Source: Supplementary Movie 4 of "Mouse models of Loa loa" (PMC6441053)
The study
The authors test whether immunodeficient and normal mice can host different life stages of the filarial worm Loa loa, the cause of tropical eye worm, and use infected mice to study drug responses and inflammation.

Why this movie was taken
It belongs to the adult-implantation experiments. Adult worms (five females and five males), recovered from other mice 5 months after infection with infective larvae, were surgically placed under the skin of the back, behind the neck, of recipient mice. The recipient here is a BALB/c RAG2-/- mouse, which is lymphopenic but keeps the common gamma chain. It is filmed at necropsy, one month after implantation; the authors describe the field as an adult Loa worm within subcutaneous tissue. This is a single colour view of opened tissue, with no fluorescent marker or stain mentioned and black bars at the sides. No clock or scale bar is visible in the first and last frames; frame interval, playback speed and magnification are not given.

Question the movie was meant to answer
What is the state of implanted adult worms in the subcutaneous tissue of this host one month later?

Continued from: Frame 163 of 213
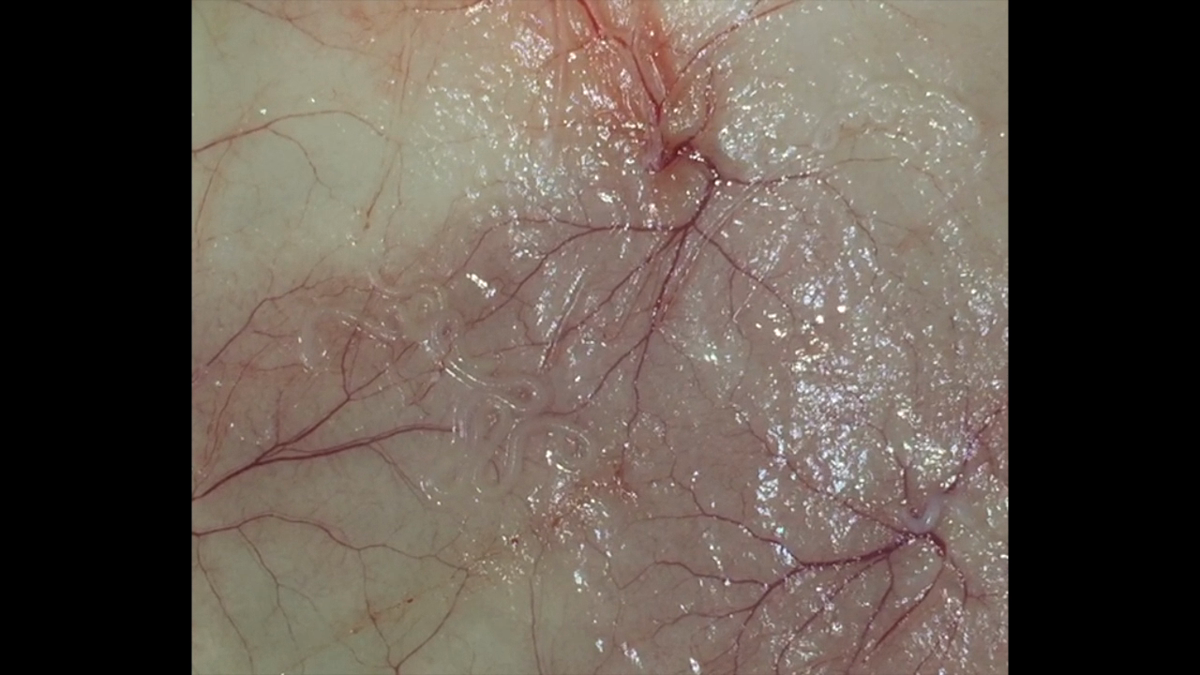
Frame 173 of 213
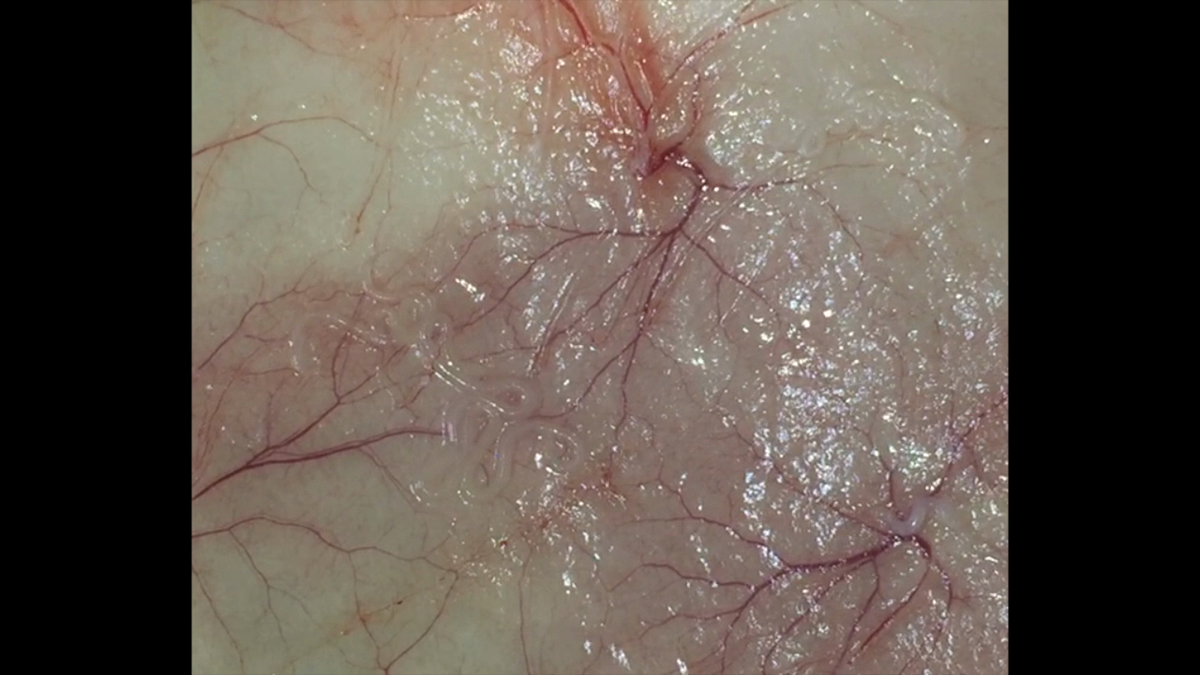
The worm's leading strand lengthens outward again. It now turns up beside the fine vessel beyond the arcade and can be followed faintly along it, while the arch behind it shrinks and slides off a stretch of the arcade, so that vessel begins to show clearly. A host vessel uncovered as the body leaves it is good evidence that the worm has shifted relative to fixed tissue. The front fades into the paler layer, so its true tip is not resolved.

The lower cluster is the quiet part now. The shoulder and outer limb of its outer hairpin hold their shape, and the inner rounded loops keep their spacing to the blunt vessel end. Activity is therefore uneven along the body, with bending concentrated near the front and the rear coils probably acting as an anchor.

The pale cord by the far trunk remains a fixed U and moves only with its vessels.

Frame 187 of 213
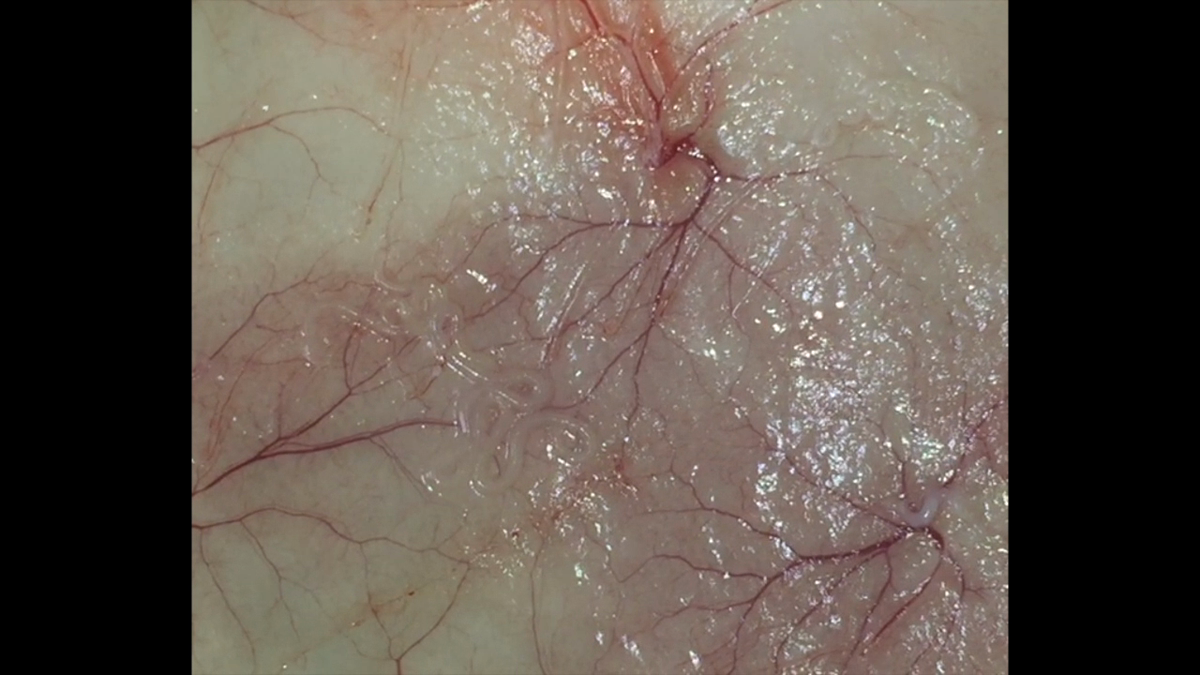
The worm keeps drawing its upper coil off the arcade. The arch behind the leading strand has lost more of its height, and the branch of the arcade it had covered is now exposed along a longer stretch. The strand still turns outward past the fork, and its faint continuation can be followed beside the fine vessel. The hook at the far side of the coil, away from the straighter stretch, also changes its edge slightly, so more than one region is active.

In the lower cluster, the outer hairpin and the shoulder leading into it make an open S that was already in place and changes only a little. Opposite bends of this kind are what alternating contraction of longitudinal muscle leaves along a nematode's body, but here the S is mostly being held. Part of the worm moves while part keeps a set posture.

The pale cord by the far trunk does not bend; its curve and its spacing to the vessel fork are unchanged.

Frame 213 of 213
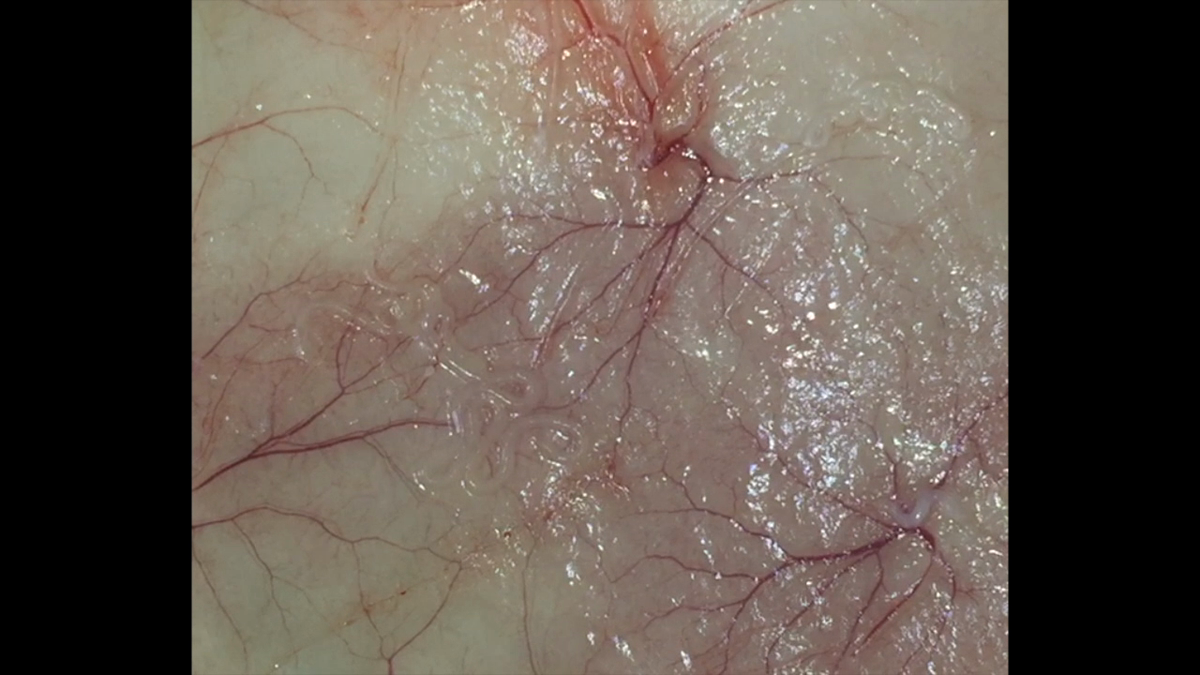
The worm is still bending at the last frame, but its outward push seems to have paused. The leading strand keeps its base beyond the vessel fork, while its faint outer part becomes harder to follow; it may have sunk deeper or drawn back slightly. The small ring beside the straighter stretch and the loop beneath the arch change their outlines. In the outer lower hairpin, the shoulder of the S relaxes into a more slanting course, and the inner edge appears to lean outward, though moving glare makes that less certain.

The pale cord by the far trunk has stayed a fixed U beside its vessels, so it gives no support for a second moving worm.

Overall, the movie supports at least one adult that is alive and motile, without a visible capsule, one month after implantation in a host lacking T and B cells. The innate immunity this host retains was evidently not enough to immobilise every worm, but this field cannot show how many survived or whether they reproduced.

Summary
Adult *Loa loa* lies in the subcutaneous connective tissue as thin, translucent coils among host vessels. In filarial worms generally, longitudinal muscle works against pressurised fluid and a flexible cuticle, so the body bends in waves. Times are given as frame numbers because there is no clock.

From frame 1 to 38 the worm makes only slight movements, and the lower loops are already rounded at the start. By frame 65 the upper ring opens into an arch whose limb swings onto the vessel arcade. That limb straightens along the arcade by 78, reverses its curve by 95 to 101, and reaches past the vessel fork by 123. It extends into paler tissue by 150, turns outward by 163, and runs faintly beside a fine vessel by 173 to 187, uncovering part of the arcade behind it. By 213 its outer part is fainter. Meanwhile a short hook closes into a small ring by 123, the neighbouring S-shaped strand straightens by 150 to 163, and the inner limb of the outer lower hairpin thins and disappears by 163.

Once the drift shared by all tissue is discounted, host vessels hold their pattern from first frame to last, while every part of the coiled worm changes. The changes accumulate with time. This is active bending, with a local outward advance of one strand. Whether the whole worm travels is unresolved.

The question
The movie answers partly. At least one implanted adult is alive and motile one month later in this RAG2-/- host. Comparing frames 38, 95, 150 and 187 shows this best, because the upper strand crosses a fixed vessel. The body stays smooth and translucent without a visible capsule.

The innate immunity left in this host therefore did not immobilise every worm. In another filaria, *Litomosoides sigmodontis*, removing type 2 innate lymphoid cells from RAG2-/- mice raised microfilariae but not worm burden (PMC9222899), so surviving adults need not mean that innate immunity is idle. The field cannot show how many of the ten survived, their sex, fertility or host cell infiltration, and without a normal mouse for comparison it cannot show that lacking lymphocytes caused survival.

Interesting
First, one strand advances while another limb disappears. The body may be gliding along its own track, or the limb may simply sink. Adult *Loa* can travel through human subcutaneous tissue at up to a centimetre a minute (PMC8075677), but without a clock or scale no speed can be given here. I am fairly sure of the local advance and unsure of net travel. Timed imaging of warmed, intact skin, with both ends of the worm marked, would separate these.

Second, a pale U-shaped cord by the far vessel trunk is about as wide as the worm but never moves relative to its vessels. A nerve or sheathed vessel seems likelier than an active worm; a resting or dead worm remains possible. A group of pale rings beyond another vessel branch also keeps its shape. Dissecting both out, and staining sections for cuticle and nerve, would identify them.

Third, small reddish patches beside the lower cluster persist from frame 1 to 213. They could mark congestion or bleeding around the worm, or dissection damage. The patches are clear; their link to the worm is uncertain. Histology for red cells, neutrophils, eosinophils and macrophages, compared with worm-free skin dissected identically, would decide.

